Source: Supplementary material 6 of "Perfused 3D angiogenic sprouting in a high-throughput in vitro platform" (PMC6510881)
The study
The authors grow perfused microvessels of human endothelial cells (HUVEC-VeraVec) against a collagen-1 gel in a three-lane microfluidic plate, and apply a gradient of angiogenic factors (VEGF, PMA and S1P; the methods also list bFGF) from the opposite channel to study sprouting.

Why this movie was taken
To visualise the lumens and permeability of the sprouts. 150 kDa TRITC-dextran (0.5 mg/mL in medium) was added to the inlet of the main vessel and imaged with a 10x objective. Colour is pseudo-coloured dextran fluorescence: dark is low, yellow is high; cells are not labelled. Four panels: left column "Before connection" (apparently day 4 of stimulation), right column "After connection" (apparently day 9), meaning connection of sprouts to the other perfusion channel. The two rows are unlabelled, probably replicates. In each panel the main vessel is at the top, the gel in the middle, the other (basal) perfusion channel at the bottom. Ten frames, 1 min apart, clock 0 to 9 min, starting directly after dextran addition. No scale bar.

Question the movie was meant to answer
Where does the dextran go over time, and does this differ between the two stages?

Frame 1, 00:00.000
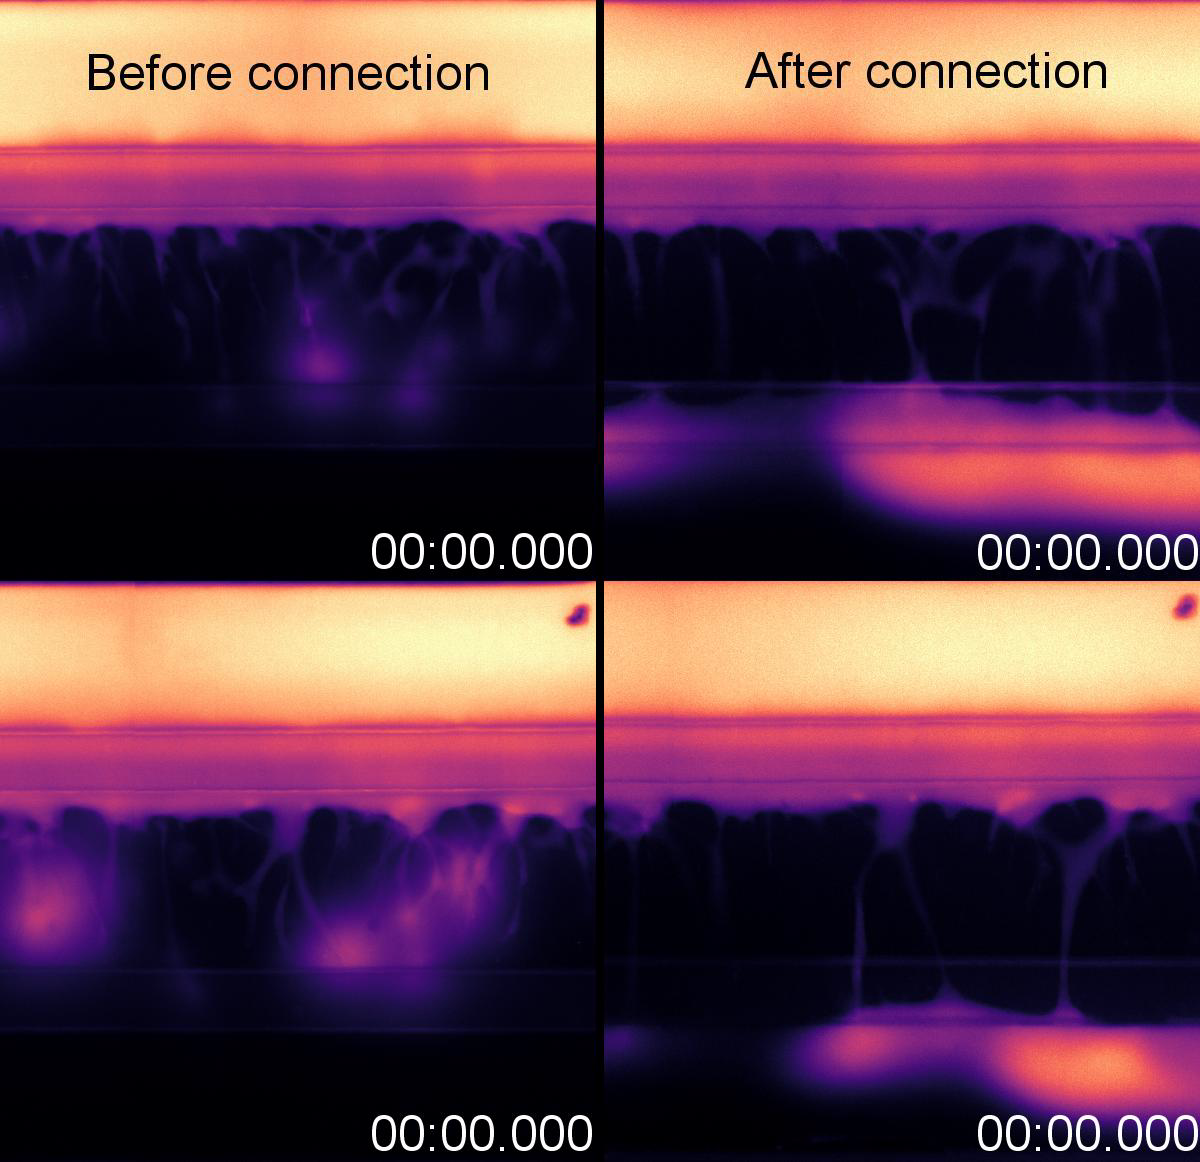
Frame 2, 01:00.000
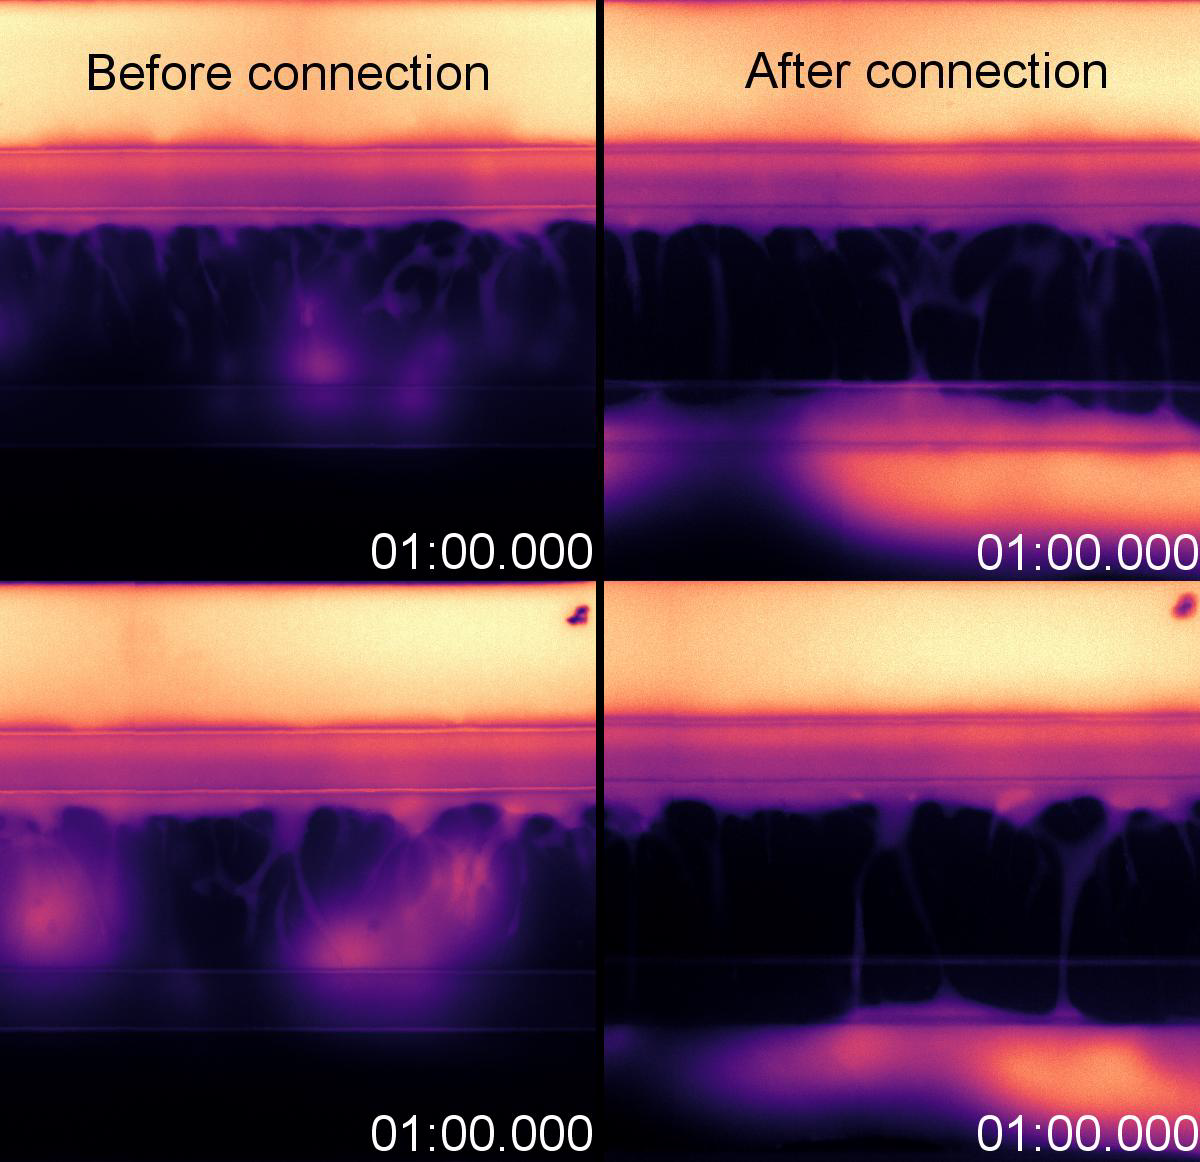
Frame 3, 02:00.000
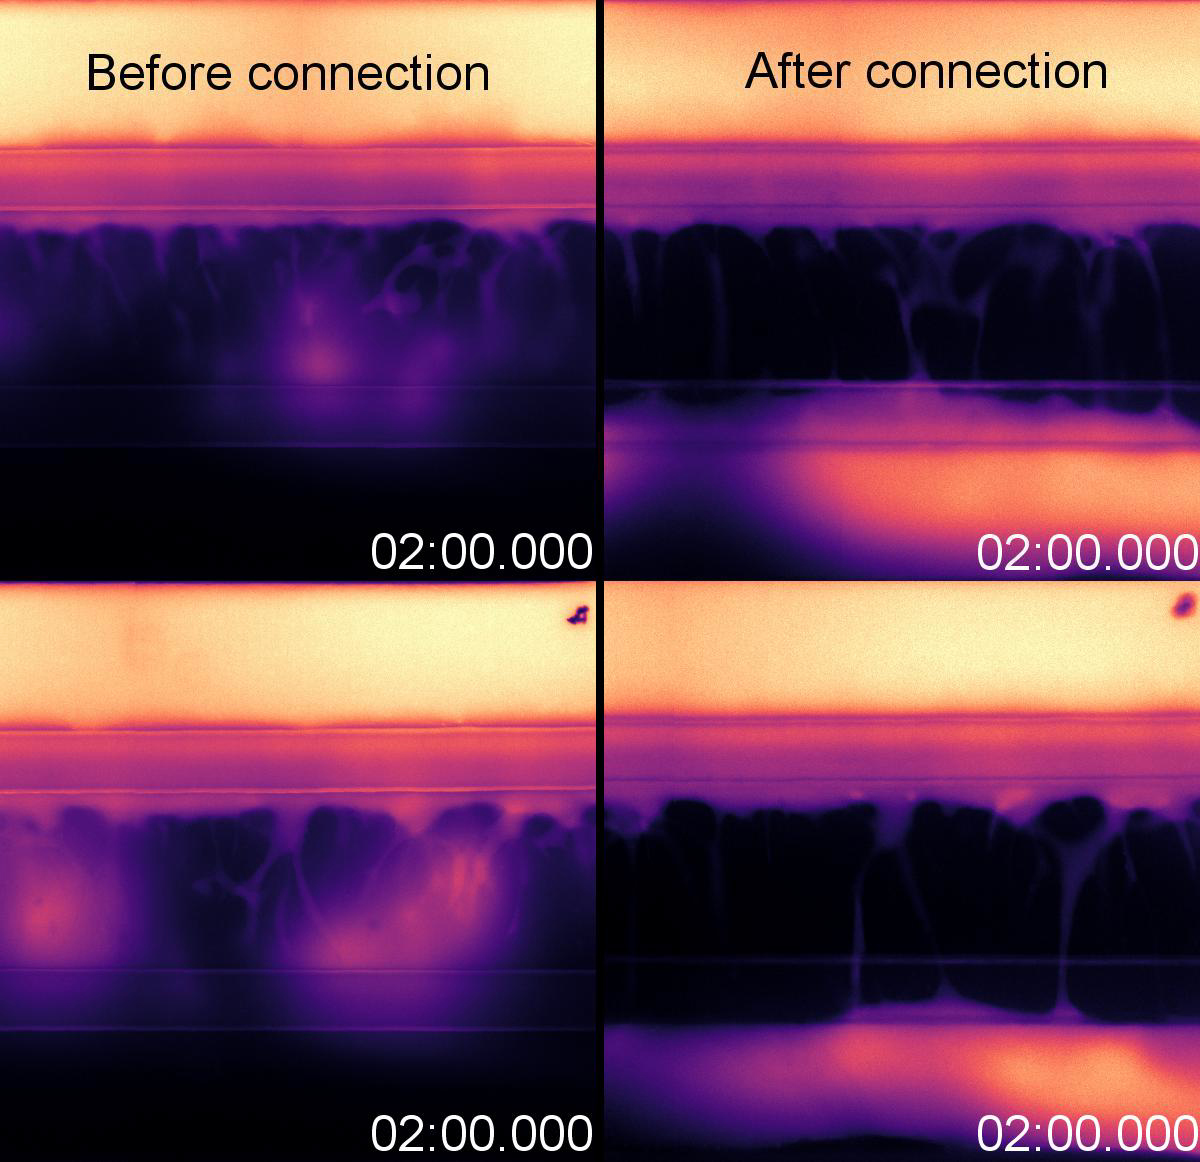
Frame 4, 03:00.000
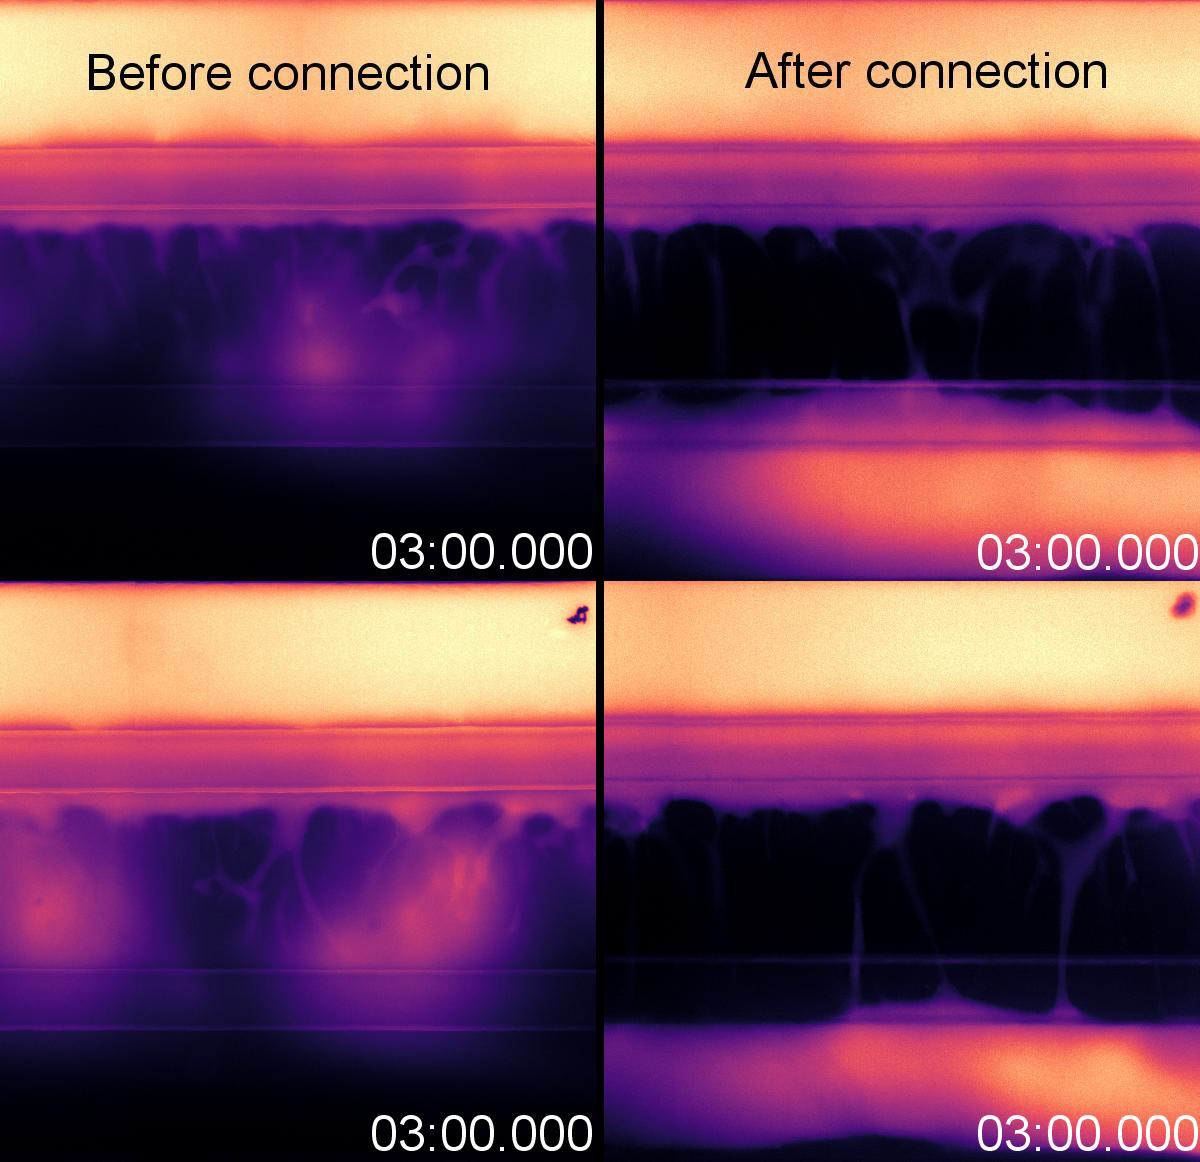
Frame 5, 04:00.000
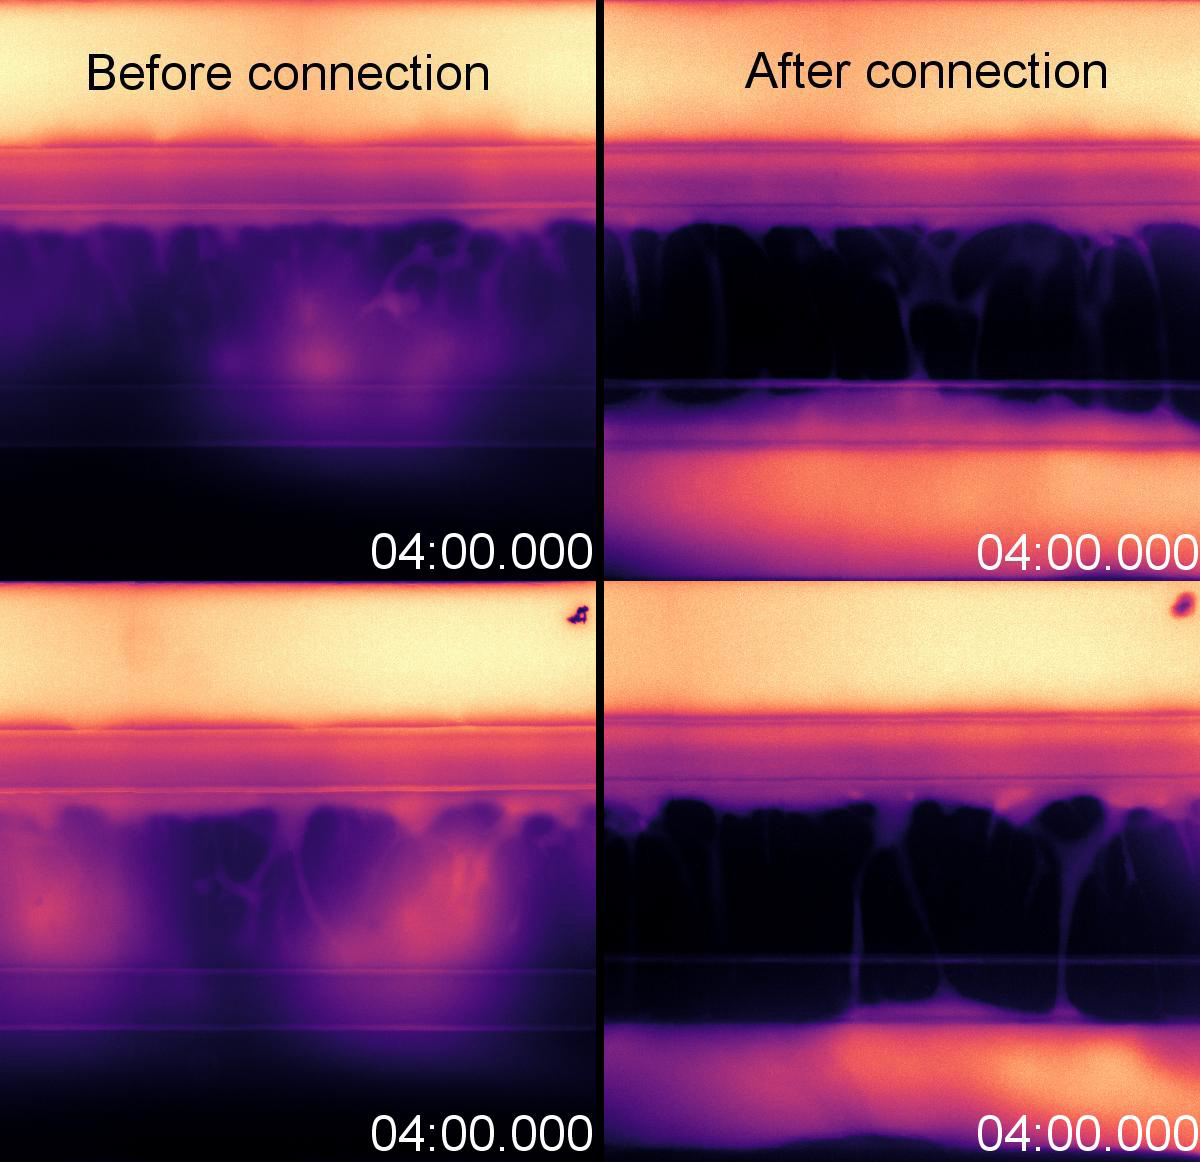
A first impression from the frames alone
Early leak sites line up with later through-vessels. Seen: the upper central cloud and the right-hand lower cloud lie at positions along the main vessel similar to those of later spanning sprouts. The lower panels share a similar dark landmark in the main vessel. Inference: leaky leading sprouts may be the ones that connect. Leakage could mark the most perfused or most advanced sprout, or outward flow from its tip could help guide it. It may be chance if the panels show different devices.

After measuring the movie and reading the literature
Day-4 leak sites partly overlie day-9 vessels
The before and after panels show the same two cultures, and 4 of 6 separate early leak sites lie on sprouts that later span the gel, but how open the sprout already was matches later survival better than leakage does, and one main later vessel had not leaked at all.

First, what could not be shown. Whether leakage matters at equal lumen width and length needs many tracked sprouts, and whether it guides or selects needs perturbation. Neither is possible with two devices and two time points. The test that could be run, leak against lumen opening as a predictor, came out against the leak reading.

What is seen: the panels are the same two cultures. Sprout-base patterns match within rows (r = 0.84 and 0.93) and not between rows (at most 0.54), and individual proximal sprouts persist. The paper does not state this in the passages read.

After registration, 4 of 6 separate strong leak sites lie within 20 pixels (about 35 um) of a tube that spans on day 9. These are the upper central leak at x=321/308 (0 px) and the lower leaks at x=347 (18), x=40 (13, faint tube) and x=462 (4). Upper x=413 and lower x=409 do not; the latter is near a dead-end branch only. The excess over shifted patterns is strong at a sensitive tube threshold and absent at stricter ones (3-4 of 7 blobs, p = 0.11-0.30), and upper leaks fit the wrong device's tubes equally well.

Comparing sprouts already present on day 4 is fairer. With repeated peaks merged, leaky sprouts end near tubes in 6/6 cases against 7/16 tight ones (p = 0.02), but 4/6 against 7/16 at the next threshold (p = 0.32). Across 24 sprouts, proximal lumen contrast separates later tubes better than leak does at every threshold (AUC 0.67-0.89 against 0.44-0.63). In one Y-shaped lower sprout the right branch leaked and the left did not. Both span later, and the tight one lies above a main early plume in the basal channel. The most intense leak left a faint tube.

Companion movies of other devices show many sprouts crossing and then thinning out. By inference, a tube on day 9 reports survival of pruning and not which sprout connected first.

The best account is a shared cause: open sprouts carry dextran to leaky tips on day 4, and open sprouts tend to remain. This is inferred, since lumen contrast is a proxy. The nearest paper opened is the source itself, which reports leaky tips, tight connected vessels and selective persistence. New here is only the day-to-day registration and an inconclusive leak-to-fate comparison. Daily short dextran pulses in many devices, with lumen width and length matched, would decide.

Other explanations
1) Leakage, or the outward flow it reports, marks or favours survivors beyond lumen opening. For: 4 of 6 sites on spanning tubes; 6/6 v 7/16 merged sprouts at the sensitive setting. Against: 4/6 v 7/16 at the next threshold (p = 0.32); leak AUC 0.44-0.63; a tight branch became a main through-vessel; upper x=413 and lower x=409 have no spanning tube; the most intense leak left a faint tube; 2 devices. About 15%. The tests it needs are a leak effect at equal lumen width and length, and perturbation of leak or flow; neither can be run here.
2) Chance alignment with closely spaced tubes. For: upper leaks fit the wrong device's tubes as well; no device significant alone in a check. Against: shift p about 0.005 at one threshold, lower-row swap worse. About 18%.
3) Different devices. Rejected: r = 0.84 and 0.93 in register. Below 1%.
4) Display or focus artefact. Magma map recovered (residual about 2 of 255); leaks are present in frame 1. Wide-field blur limits positions to perhaps 10-20 px. About 1-2%.

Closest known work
PMC6510881 (source, opened) is the nearest: same data; tip leakage, tight connected vessels, pruning and persistence. Left as new: registering the two days, and the per-sprout comparison of leak with fate, which is inconclusive.
PMC8876009 (opened by passages): flow guides sprouts, and connected vessels carry 70 kDa dextran without leaking; no per-sprout leak before connection in the passages read.
PMC7370283 (opened by passages): perfused iPSC endothelial sprouting assay; no passage on dextran leak or anastomosis was returned.
PMC8184799 (opened by passages): perfusable lumens in synthetic gel; no leak-to-fate link in the passages read.
PMC11841990 and PMC3795766 (search openings only): hydrostatic pressure in tip migration; flow changes during pruning in zebrafish. Not used as tests.
Nine searches of open titles and abstracts found no paper linking tip leakage to later connection.

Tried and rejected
Different devices. Inferno and plasma colour maps, rejected for magma (its picture, made with inferno, served only to look at shapes; all numbers use magma). Whole-profile leak-tube correlation: upper 0.31, lower 0.08. A single tube threshold, replaced by a sweep that exposed sensitivity. Counting 6 of 7 matches, rejected because x=409 matches a dead-end branch. Random shifts as the only null: too lenient, since leaks arise on sprouts; replaced by leaky against tight sprouts. Counting several peaks on one sprout, replaced by merged counts. Sprout reach does not predict tubes (AUC 0.29-0.47), but the reach measure is disturbed by dextran clouds. The 5/6 v 5/16 count was made by eye after seeing the result.

